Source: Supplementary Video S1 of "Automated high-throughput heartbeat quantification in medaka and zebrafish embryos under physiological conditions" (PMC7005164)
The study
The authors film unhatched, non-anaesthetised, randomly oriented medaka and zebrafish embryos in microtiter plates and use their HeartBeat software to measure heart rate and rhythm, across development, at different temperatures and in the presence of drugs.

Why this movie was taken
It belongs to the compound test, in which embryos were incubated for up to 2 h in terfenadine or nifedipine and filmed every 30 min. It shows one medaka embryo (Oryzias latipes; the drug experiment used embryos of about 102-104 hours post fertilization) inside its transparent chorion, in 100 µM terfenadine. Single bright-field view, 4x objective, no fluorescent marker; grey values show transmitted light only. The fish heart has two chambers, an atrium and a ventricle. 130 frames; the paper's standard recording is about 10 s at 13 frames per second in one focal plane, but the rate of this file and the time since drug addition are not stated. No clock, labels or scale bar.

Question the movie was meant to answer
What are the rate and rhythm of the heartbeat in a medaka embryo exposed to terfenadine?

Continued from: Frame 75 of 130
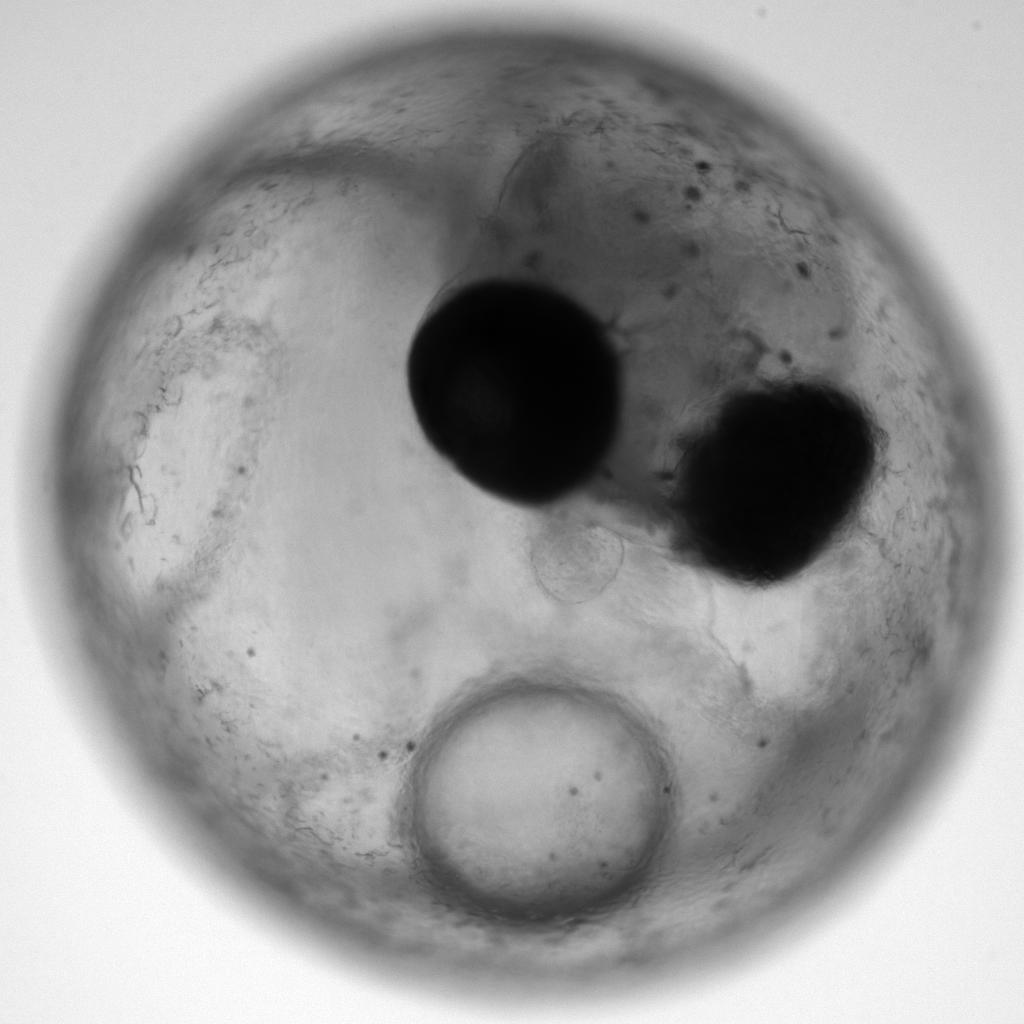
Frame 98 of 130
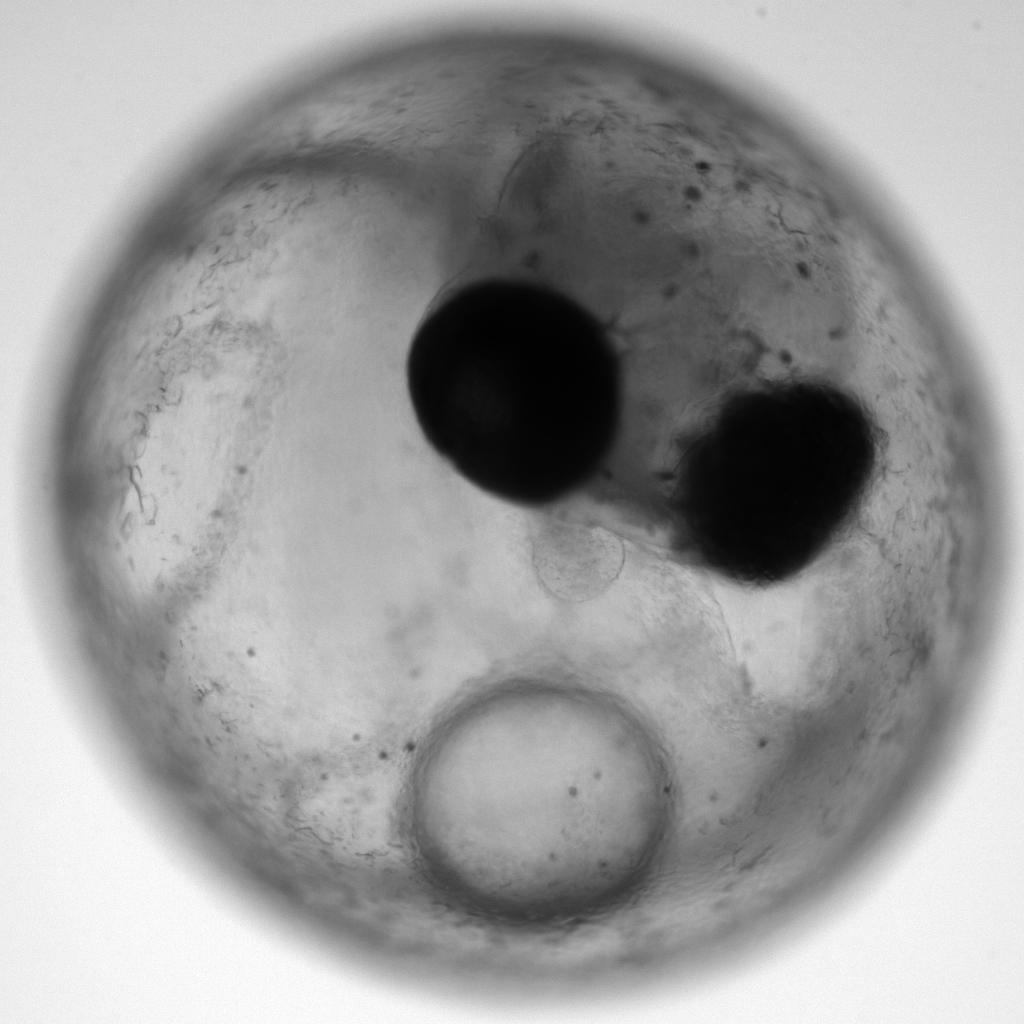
The heart keeps its alternating rhythm, with no visible drift in timing or chamber filling. The atrial beat of 75 is answered: the ventricle is widest at 77 and emptied by 80. The next, at 81, only refills it. The beat at 87 is answered in turn, with the ventricle full at 88-89, its base darkening at 90-91 as it shortens, and small by 92, while the atrium is distended with grainy blood. The atrium draws in at 93, and by 94 it has transferred that blood into a round, full ventricle, which holds its load through 98 without ejecting while the atrium refills and its outer wall bows out again.

The ventricle reaches the same held width after each unanswered beat and the same smallest width after each ejection, so neither chamber is visibly tiring or dilating over this stretch.

Filling is quick and atrially driven, and the ventricle empties strongly when it is excited, so the defect remains one of excitation. Prolonged ventricular refractoriness from terfenadine's ERG block is still the likely cause, but failed conduction at the canal is not excluded.

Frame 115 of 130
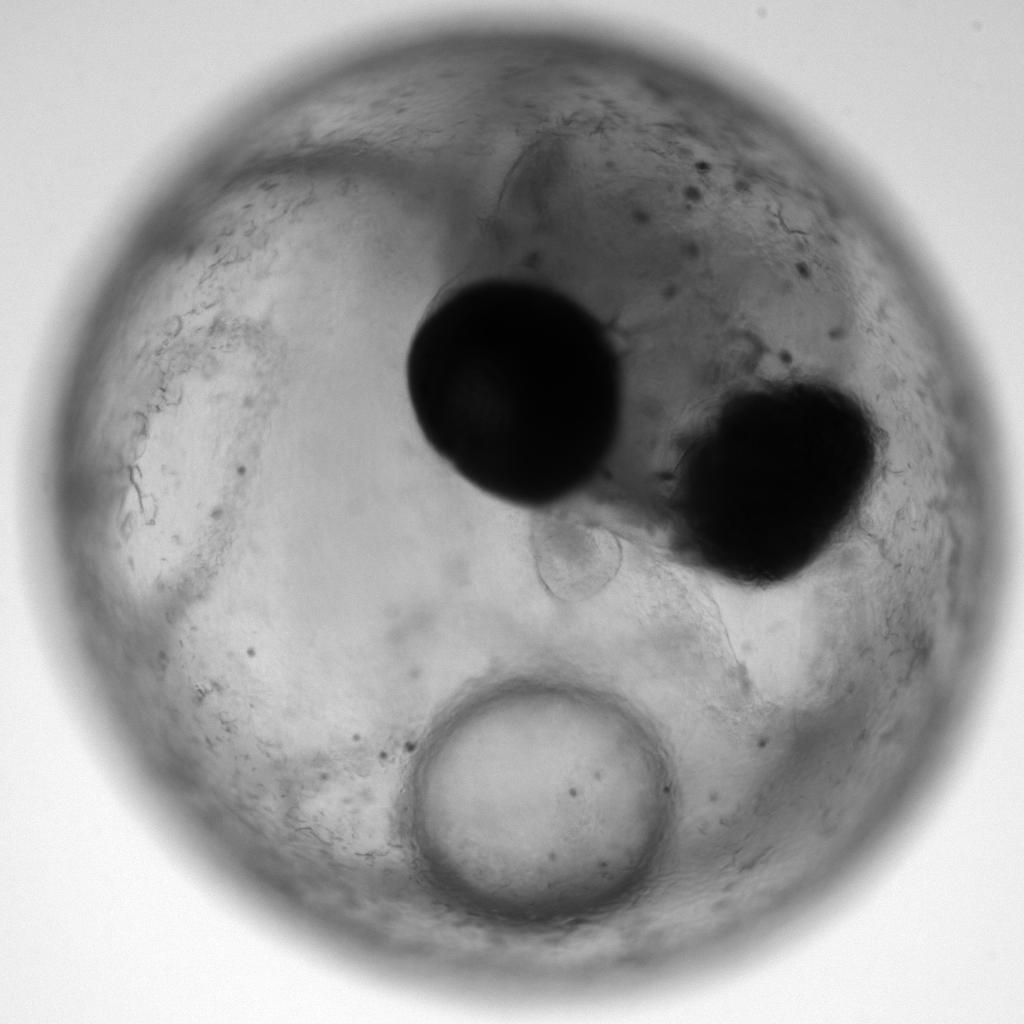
The heart completes another alternation and enters a further conducted beat, so the 2:1 rhythm still holds. The atrial beat at 99 is answered, with the ventricle widest at 101 and emptied by 104-105. The one at 105 is not: the ventricle refills by 106 and holds its blood through 110. The atrium is distended by 111, and between 111 and 112 it contracts and tops up the ventricle, which is widest at 113, roughly one-seventh wider than before. The ventricle tapers at 114 and shrinks at 115 while its base darkens, probably as blood is packed toward the outflow.

This sequence matches frames 2-6 stage for stage, nine ventricular cycles later. A cycle of just over 12 frames gives roughly 65 beats per minute against 129 atrial beats at 13 frames per second. The conduction delay and the start of ejection look unchanged.

Each ejection therefore probably empties two atrial loads, and the added stretch may partly offset the halved ventricular rate. The muscle still contracts when excited, consistent with late recovery after ERG block, though conduction failure at the canal remains possible.

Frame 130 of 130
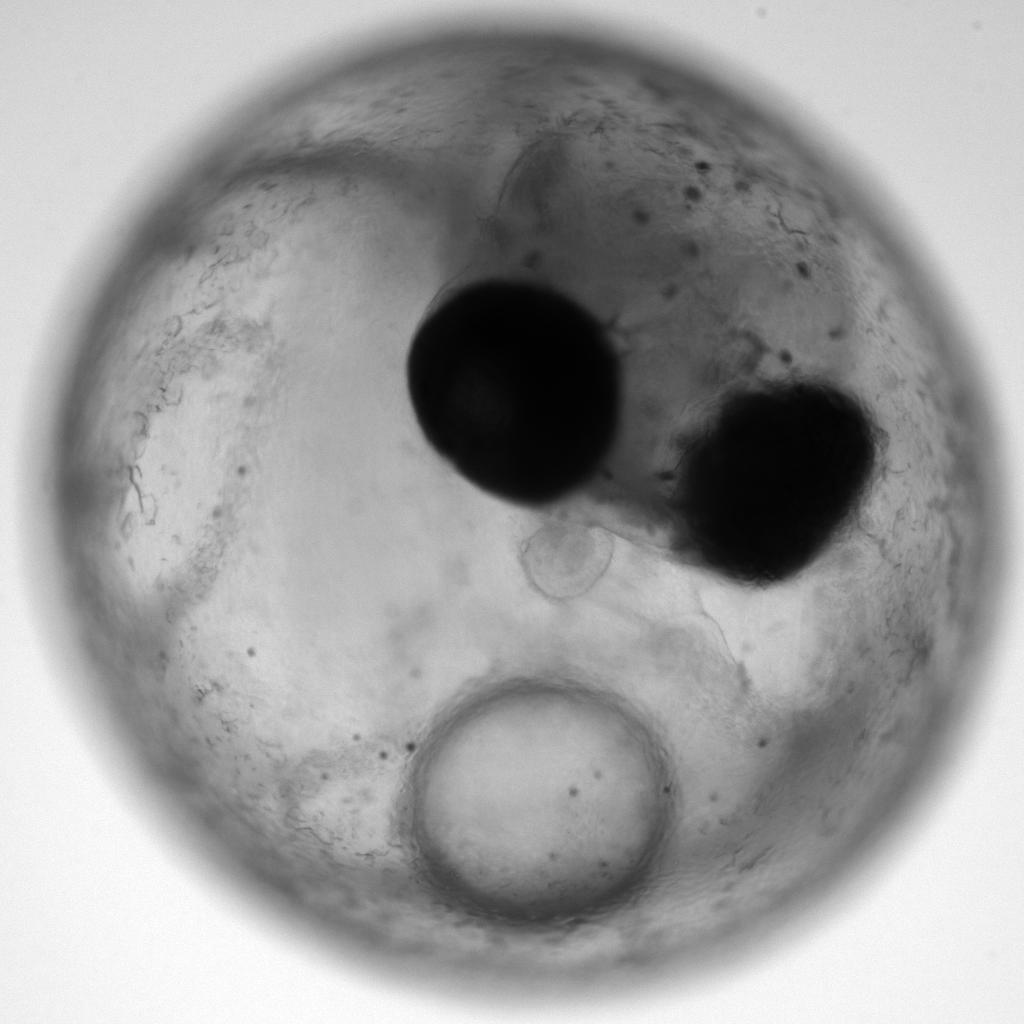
The ventricle goes through one unanswered and one conducted beat, and the next atrial impulse arrives almost as soon as it is emptied. Its ejection ends at 116-117, and the atrial beat at 117 refills it by 118, but it only holds that blood through 122. The beat at 123 is answered: the ventricle is full at 124-125, tapers at 126, and keeps shrinking to about 70% of its filled width by 128-129. Shortening therefore lasts about four frames, or 0.3 s at 13 frames per second. Meanwhile the atrium distends with grainy blood, then draws in at 129-130, and the ventricle widens by about a fifth in that single step.

This atrial beat falls where an unanswered one is due, but the movie ends too soon to show the outcome. The ventricle has already gone slack enough to take in blood by then. Its membrane could still be refractory after ERG block, but this relaxation does not favour that over an unrecovered canal.

Stages at 115 and 127 match, giving a 12-frame ventricular cycle: about 65 ventricular and 130 atrial beats per minute. The rhythm is regular 2:1 block; terfenadine is the likely cause, but no untreated recording is shown.

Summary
This medaka heart is a two-chamber pump in which the atrium fills the ventricle and passes on the electrical impulse. Here the filling succeeds on every beat, but the impulse is answered only on alternate ones. The atrium contracts 22 times, evenly, once every 6 frames (about 0.46 s at the standard 13 frames per second), so the pacemaker stays regular throughout.

After the first atrial beat, the ventricle fills, tapers at frame 5 and is smallest at 8. The atrial beat at 9 refills it but is not answered, and the one at 15 is. This alternation never breaks: conducted beats come at about 3, 15, 27 and so on every 12 frames to 123, and unanswered ones at 9, 21, 33 and so on to 117. The ventricle's emptied, held and fullest sizes stay nearly constant from cycle to cycle. At 130 it is already refilling as the next atrial beat begins.

Terfenadine is known to block ERG potassium channels and delay repolarisation. In zebrafish embryonic hearts it prolonged the action potential until only every other stimulus was answered (PMC7844309). The ventricle is probably still refractory when every second impulse arrives, although failed conduction at the canal would look the same.

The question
The atrium beats at about 130 per minute and the ventricle at about 65, both regularly, which is 2:1 atrioventricular block. The movie answers the rhythm clearly: all 11 conducted beats and 10 unanswered ones are visible and alternate without exception. Only the last atrial beat, at 129, has no visible outcome.

The rates are only partly answered, because they assume 13 frames per second; the 2:1 ratio does not. Cause is not established, since no untreated recording or time since drug addition is given. The companion movie, a zebrafish embryo, is also in terfenadine and so is not a control.

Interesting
First, each unanswered atrial beat widens the emptied ventricle by about a quarter, and the next conducted beat by about another seventh. Each ejection may therefore carry two atrial loads, partly protecting output. I am confident of the filling but unsure of the compensation. Ventricular volume and blood-cell flow before and after the drug would test it.

Second, the timing limits the explanation. An unanswered impulse should reach the ventricle about six frames after the previous one, roughly 0.46 s. Untreated zebrafish embryonic ventricles have action potentials of about 0.23 s, while ERG-mutant breakdance hearts reach about 0.5-0.6 s and also show 2:1 block (PMC7844309). Refractoriness lasting between one and two atrial intervals would therefore be enough, if medaka is similar. Against this, the ventricle already relaxes and fills before that impulse is due, so canal failure remains open. Voltage mapping of both chambers, or direct atrial pacing at several rates, would separate them.

Third, the atrium contracts as the ventricle finishes shortening (129-130), which could cause brief backflow into the inflow tract. The overlap is clear, but the ventricle widens by about a fifth within one frame, so it does not seem stiff; backflow is a guess. Faster imaging of blood cells at the canal would show it. The atrium itself is not obviously slow: untreated medaka at a comparable organ stage beat at about 116 per minute at 26 °C (PMC3936829), though temperature and age may differ here.

